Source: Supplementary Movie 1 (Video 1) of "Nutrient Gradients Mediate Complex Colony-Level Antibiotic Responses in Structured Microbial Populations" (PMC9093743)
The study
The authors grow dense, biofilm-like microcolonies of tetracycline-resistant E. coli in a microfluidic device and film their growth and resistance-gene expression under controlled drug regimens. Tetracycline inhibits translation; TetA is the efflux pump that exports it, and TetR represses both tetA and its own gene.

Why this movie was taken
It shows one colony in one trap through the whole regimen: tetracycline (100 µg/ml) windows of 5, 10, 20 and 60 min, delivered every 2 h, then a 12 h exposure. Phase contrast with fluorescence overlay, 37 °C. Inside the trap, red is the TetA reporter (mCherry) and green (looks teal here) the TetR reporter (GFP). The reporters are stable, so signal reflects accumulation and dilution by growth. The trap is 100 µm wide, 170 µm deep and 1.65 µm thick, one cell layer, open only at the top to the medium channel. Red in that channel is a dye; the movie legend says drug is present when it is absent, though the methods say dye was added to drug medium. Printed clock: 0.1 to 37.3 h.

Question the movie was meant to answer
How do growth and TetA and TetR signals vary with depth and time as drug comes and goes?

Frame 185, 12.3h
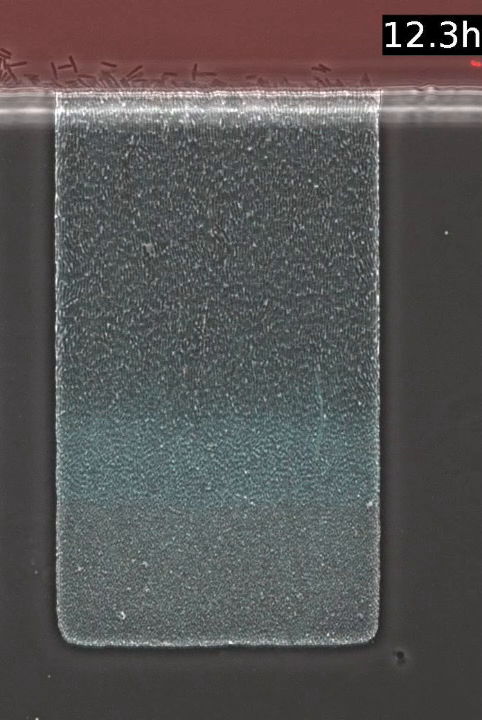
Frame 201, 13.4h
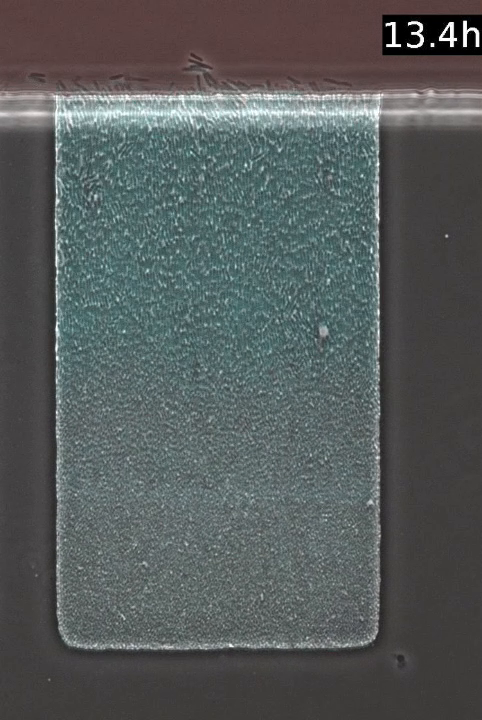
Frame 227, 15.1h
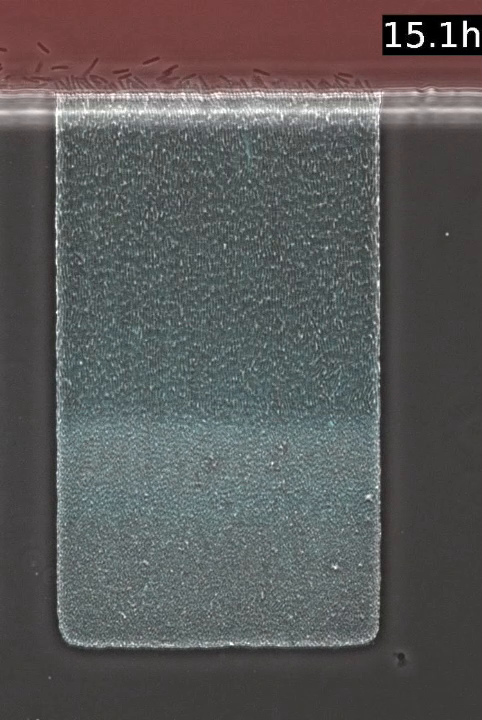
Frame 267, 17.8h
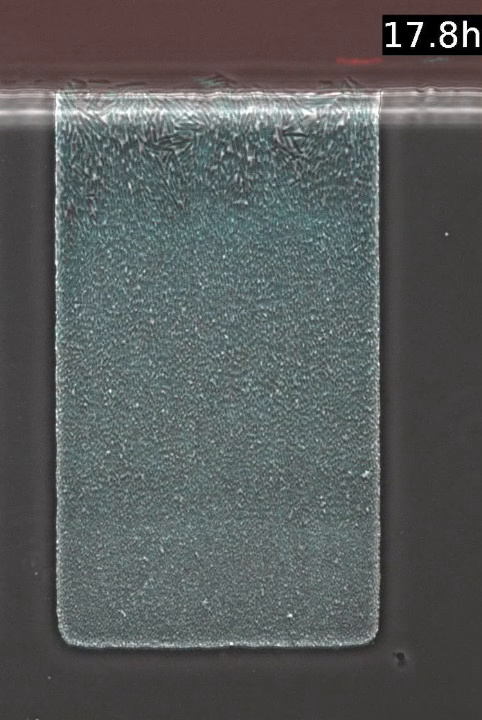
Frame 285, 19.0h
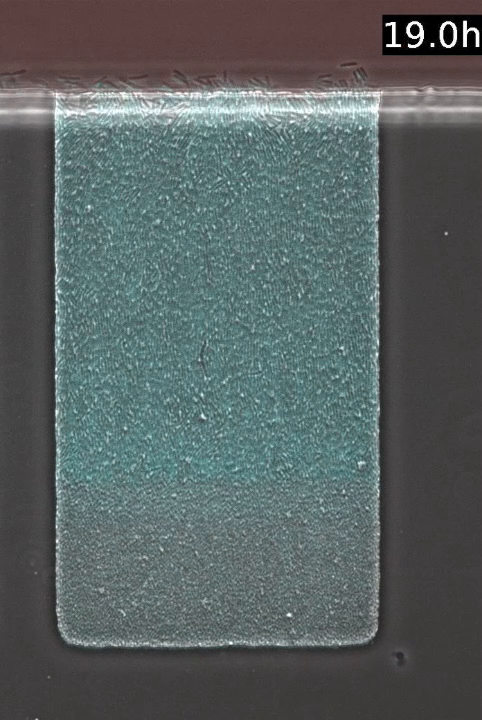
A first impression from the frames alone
The same drug gives a strong, orderly front response in the fourth pulse but a weak, disordered one at the start of the long exposure, possibly because the first front was still primed. Frames: by 13.4 h, about 0.9 h into the 60-min pulse, the front is uniformly and strongly TetR-marked and its rods stay packed. By 17.1 h, about 0.6 h into the long exposure, the front is only modestly marked. By 17.8 h it shows gaps, disordered large rods and weak TetR signal, and it is then expelled. Both fronts were growing with a doubling time near 23 min beforehand. From the notes, the first front had about 1.7 h without drug and its faint TetR signal was only just fading at 12.3 h; the second had about 3 h and was dark by 16.0 h. Inference: a few extra doublings may have diluted residual pump below what is needed to win the race against translation arrest, giving a short memory of earlier exposure. The differences in exposure length and in the exact times compared are the main caveats.

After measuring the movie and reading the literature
Same drug, weaker response from the colony's surface
In one filmed colony, the fast-growing surface bacteria made about twice as much resistance reporter in a one-hour tetracycline pulse as at the same times in a later long dose; leftover protein from the pulse before may explain it, but this is untested, and in both cases growth fell sharply and the cells were pushed out.

What is missing comes first. The explanation needs 60-min pulses after varied gaps and varied priming, and a 60-min pulse on a naive colony. The movie has neither: one fourth pulse and one long exposure, in one colony, in fixed order.

The contrast itself is real. Channel dye dates the two drug onsets to frames 188 and 248, and growth falls within 8 min of all five dye losses, so lost dye means drug. For 12 min the two fronts gain TetR reporter alike (3.7, 4.2 grey levels). Then they part: 8.3 against 6.0 at 20 min, 17.6 against 9.8 at 40 min, 21.2 against 10.6 at 52 min. Material tracked from three depths keeps the difference, so it is not cells from below moving into view. Voids reach 1.67% of the front in the long exposure at 48 min and 0.14% in the fourth pulse (seen).

Growth differs less. At 16-28 min it is 1.47 against 1.12 doublings/h; by 48-56 min 1.01 against 0.77 near the mouth and equal deeper. Both fronts are expelled, so the fourth-pulse front does not win the race; it only keeps expressing longer.

A growth-diluted residue is the best account (about 45%). Only the fourth-pulse front began with leftover TetR signal. The third pulse, with nearly the same gap but no front residue, rose like the long exposure over its 16 min of usable drug time and climbed after wash-out, so residue fits better than gap length. That control is thin: third and fourth pulses are equal at 12 min and split at one frame, and dye return distorts the next. Other measurements go against a simple pump memory. Third-pulse material at 92 um had some residue yet lacked the strong response; long-exposure material starting in the TetA-red band synthesised no better; and doubling residue with depth in the fourth pulse added little. Repressor buffering, a lingering physiological state and exposure order remain open. Cause is untested.

The paper plots both responses in separate figures (2-3 and 4-5), and its second trap shows the same contrast by eye. In the text read it does not compare them, gives memory to dormant interior cells and describes fronts as arrested alike. Memory through inherited, diluted protein is known from E. coli lac. What is left is a possible new case of that known kind, in fast-growing surface cells under tetracycline, needing raw mCherry and repeated pulses.

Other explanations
(1) Residual TetR buffering drug, or a lingering physiological state from the 20-min pulse, instead of TetA: fits the same data and fits point (c) better; about 25%. (2) Drug-free gap length or position in the sequence itself (long prior 60-min pulse before L): P3 leans against gap length, on about 16 min of drug; prior-pulse history is not separable; about 15%. (3) Unequal dose or drug activity: dye drop equal (R-G about 22 in both) and similar first fall in growth, against; activity unmeasured; about 10%. (4) Different material moving into the front: tracks from 67, 80 and 92 um keep the difference, against; about 3%. (5) Overlay artefact (dye in red, red reporter subtracting from the proxy): too small for an 8-10 level gap in the front, against; about 2%. Voids in L are probably a consequence of arrest; cause untested.

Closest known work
PMC9093743 (opened): nearest for this system; pre-existing TetA sets first-hour growth, with memory in interior cells. PMC4177670 (opened, passages): nearest for the mechanism; inherited E. coli lac proteins, diluted by growth, shorten lag on re-exposure, with the gap varied properly. Left as new: only the observation that a fast-growing surface layer under tetracycline differs two-fold in TetR response between two exposures, with a possible residue. PMC12086408 (opened, passages): evolution under daily tetracycline doses, with growth dilution of TetA and TetR in the model; no residual-memory test in the passages read. PMC10988634 (opened, passages): expression-growth feedback splits recovered and arrested cells; no re-exposure in the passages read. PMC4363326 and PMC10415926: abstracts only.

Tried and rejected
First report's claim that P3 stalls cleanly in drug: narrowed, because returning dye lowers the proxy at +20 min. P1 and P2 (5 and 10 min) are too short to test stalling. First PIV script gave no output; its replacement recovers 2.7 doublings/h before drug, close to the paper's 2.6. mCherry in the front cannot be separated from phase grey. Residual gradients with depth, within P4 and L, did not support a graded effect of residue. Literature: 7 searches, open papers only; absence from print not established.

